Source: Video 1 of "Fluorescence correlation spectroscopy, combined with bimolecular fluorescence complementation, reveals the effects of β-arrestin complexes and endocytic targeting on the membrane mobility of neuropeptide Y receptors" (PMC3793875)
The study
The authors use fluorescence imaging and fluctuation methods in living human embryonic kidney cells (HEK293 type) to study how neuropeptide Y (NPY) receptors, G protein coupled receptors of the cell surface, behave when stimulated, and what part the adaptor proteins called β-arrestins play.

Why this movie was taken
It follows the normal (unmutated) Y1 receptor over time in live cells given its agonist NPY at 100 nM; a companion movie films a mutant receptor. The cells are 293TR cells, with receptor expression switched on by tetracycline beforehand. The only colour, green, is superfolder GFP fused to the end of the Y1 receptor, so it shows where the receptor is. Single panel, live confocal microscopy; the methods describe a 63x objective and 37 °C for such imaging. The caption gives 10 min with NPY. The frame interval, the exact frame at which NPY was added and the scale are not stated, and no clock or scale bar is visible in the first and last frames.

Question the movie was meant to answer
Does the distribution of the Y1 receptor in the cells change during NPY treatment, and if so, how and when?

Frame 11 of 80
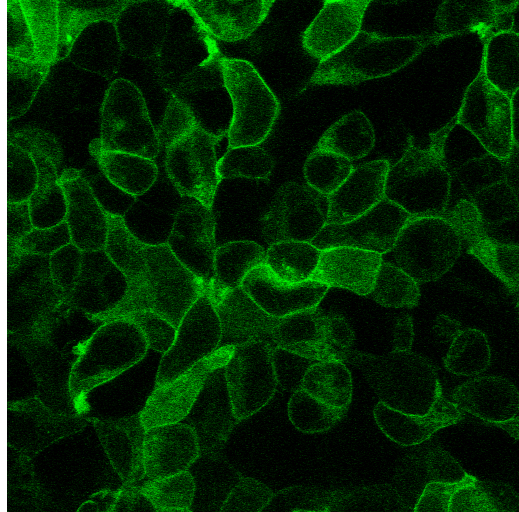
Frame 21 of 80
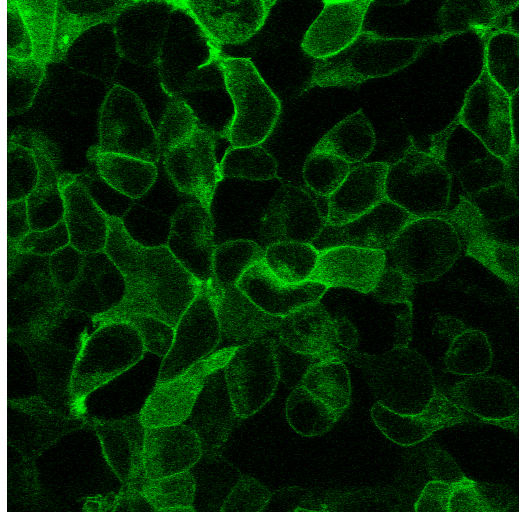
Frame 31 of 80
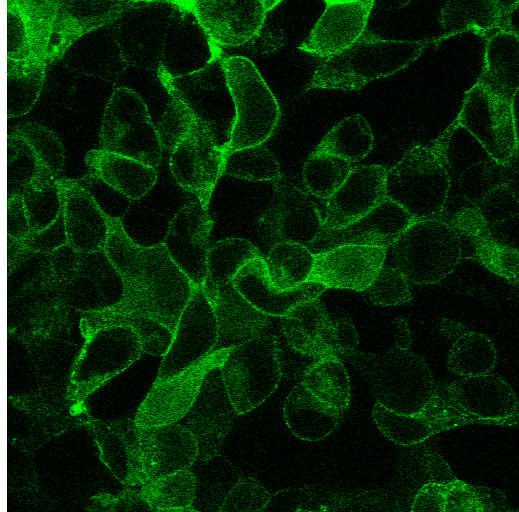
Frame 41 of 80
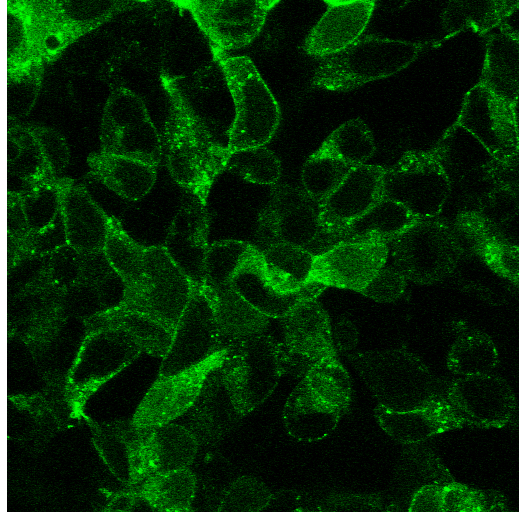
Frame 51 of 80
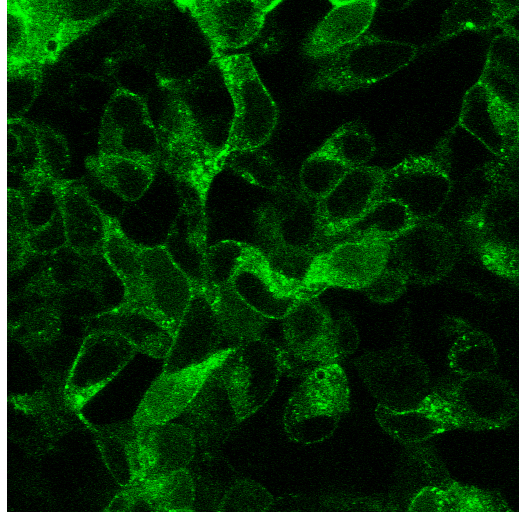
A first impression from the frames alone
Y1 clustering starts at different times in different cells, and expression level does not fully explain the order. Seen: dimmer cells bead around frames 30-32. The tall and spindle-shaped bright cells keep mostly smooth rims or haze until about frames 37-39, and the blocky bright cell stays largely hazy. Countercase: fairly bright cells at the lower right corner and right edge are already granular by about frames 31-34. Inference: excess Y1 may saturate arrestin, kinase or clathrin capacity, or hide clusters optically. The early bright cells suggest a second variable, such as the stoichiometry of adaptor to receptor or access to ligand. This adds to the expression idea in the notes by naming cells that do not fit it.

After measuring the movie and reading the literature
Bright cells look later than they are
After the hormone NPY, all three bright cells said to be late began gathering their Y1 receptors into spots at frames 31-32, like many dimmer cells; faint contrast against a bright background explains much of their apparent delay, but two of the three still built up spots a few frames late.

When NPY binds Y1, β-arrestin binds the phosphorylated tail and receptors gather into pits and vesicles. The first reader saw dim cells bead at frames 30-32, two bright cells at 37-39, a third hardly at all, and other bright cells early, and proposed saturated machinery plus a second variable.

The test that would settle the optical explanation came out mixed. Giving each bright rim the dim rims' time course, scaled to its own lower plateau, predicts that blocky stays below a fixed contrast (it crosses only at frame 53), spindle crosses at 37 (seen 39) and tall at 33 (seen 37). Of 11 brighter rims, 7 cross later than predicted and 3 earlier. Contrast therefore explains blocky, most of spindle and part of tall.

The response itself is clear: the spot index rises from frame 28 to 1.5 times baseline near 37, while the arrestin-blind mutant stays at 0.97-1.05. Drift, saturation and splicing do not explain it.

Scored against local background, 3 of 3 named late cells begin at frames 31-32 and not 37-39. Since that threshold favours bright cells, I also timed each rim against its own plateau. Half-rise is 32.5, 32.5 and 29.3 in tall, spindle and blocky, within or next to the dim range of 27.9-33.3. Two-thirds rise is 37.3, 36.5 and 30.2, against 28.6-35.9, so tall and spindle finish late. Whole-cell fits agree: +2.5, +3.0 and 0.0 frames.

Brightness does not set the order in any full set: 19 rims (half-rise rho=0.15), 39 masks (rho=0.07), 127 tiles (rho=0.00). The interval, -2.4 to +0.75 frames per doubling, leaves room for a small effect. What brightness does track is contrast: beads stand out less on bright rims (rho=-0.65). The early corner cells have high bead contrast, so visibility can account for them without a second variable. Injected beads gave mixed support.

Timing does vary between cells more than a common-time null (2.7 against 1.35 frames), but split-half agreement is weak (0.23-0.38) and focus and shape change in this window. The cause is untested, and saturation cannot be inferred: pre-stimulus structures are equally sublinear in brightness.

The paper uses the movie only to contrast wild type with mutant; all figures are population or FCS/FRAP measures, and its lines are mixed populations. The nearest opened work scores spots by visible contrast (PMC3470869). The reported order is largely a visibility effect with a small unexplained lag in two cells, from one movie. I score it low.

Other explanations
1. Real timing differences between cells, cause unknown (about 35% that they exist beyond focus and movement; can coexist with the main explanation). For: shift SD 2.7 against null 1.35; tall and spindle reproducible between mask halves (SD of half difference 0.6) and late again on rims (two-thirds rise 37.3 and 36.5); 7 of 11 brighter rims later than predicted. Against: split-half rank correlation only 0.23-0.38; no link to position, free space or neighbours; focus and shape changes at frames 25-45 are not in the null.

2. Excess Y1 saturates arrestin, kinase or clathrin and delays clustering (about 10%). For: tall and spindle lag; hint in 13 reproducible masks (rho=0.45, p=0.13); 7 of 11 rims. Bead amplitude is sublinear in brightness (slope 0.33, CI 0.09-0.64). Against: no relation in the full sets, blocky (among the brightest) is not late in rise, and the four latest masks are dim to medium (c42, c43, c34, c35). Pre-stimulus structures are equally sublinear (top spots 0.35 before, 0.31 after). The needed test, titrating tetracycline or arrestin, cannot be run here.

3. Ligand access: free-space distance rho=0.10, p=0.56; a crude proxy, not a direct test.

4. Drift, saturation or splice: rejected for the global response; single-cell focus change remains possible.

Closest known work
Nearest opened: PMC3470869 (passages): mu-opioid receptors cluster in coated pits and control pit lifetime by ubiquitination. Same kind of event; it scores a spot from the frame where it 'visibly exceeded the plasma membrane surround', a contrast criterion like the one at issue here. Differs: TIRF, single pits, another receptor, no onset by cell.
PMC3793875 (source, opened): same cells and response at population level.
PMC4227836 (passages): CB1 in HEK293 cells, agonist-specific dwell times in pits; single pits, not onset by cell.
PMC5399295 (abstract only): arrestin/AP2 inhibitor.
Left as new: only an unexplained spread of a few frames in cluster build-up among Y1 cells in one movie. My searches found no paper on Y1 onset against expression in single cells; reference 24 (2010 BiFC study) was not found in the open collection.

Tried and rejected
- My first claim that contrast alone recreates the reader's order: weakened by the scaled time-course test (tall 33 predicted, 37 seen).
- Global DoG count: dominated by noise and rims.
- Hinge onset and half-rise against brightness: rho -0.07 and 0.03.
- Bead amplitude saturating with expression: pre-stimulus structures scale the same way; the contrast correlation divided by the mean (rho=-0.68) has a ratio bias.
- Wave of ligand arrival: no x, y, free-space or neighbour effect.
- Bright (>=60, n=14) against dim (n=26) shifts: p=0.15.
- Limits: a 3 SD threshold favours bright cells, whose relative noise is lower, hence the threshold-free rise test; hand-traced rims and masks include neighbouring membrane. The frame interval is not stated, so lags are in frames.

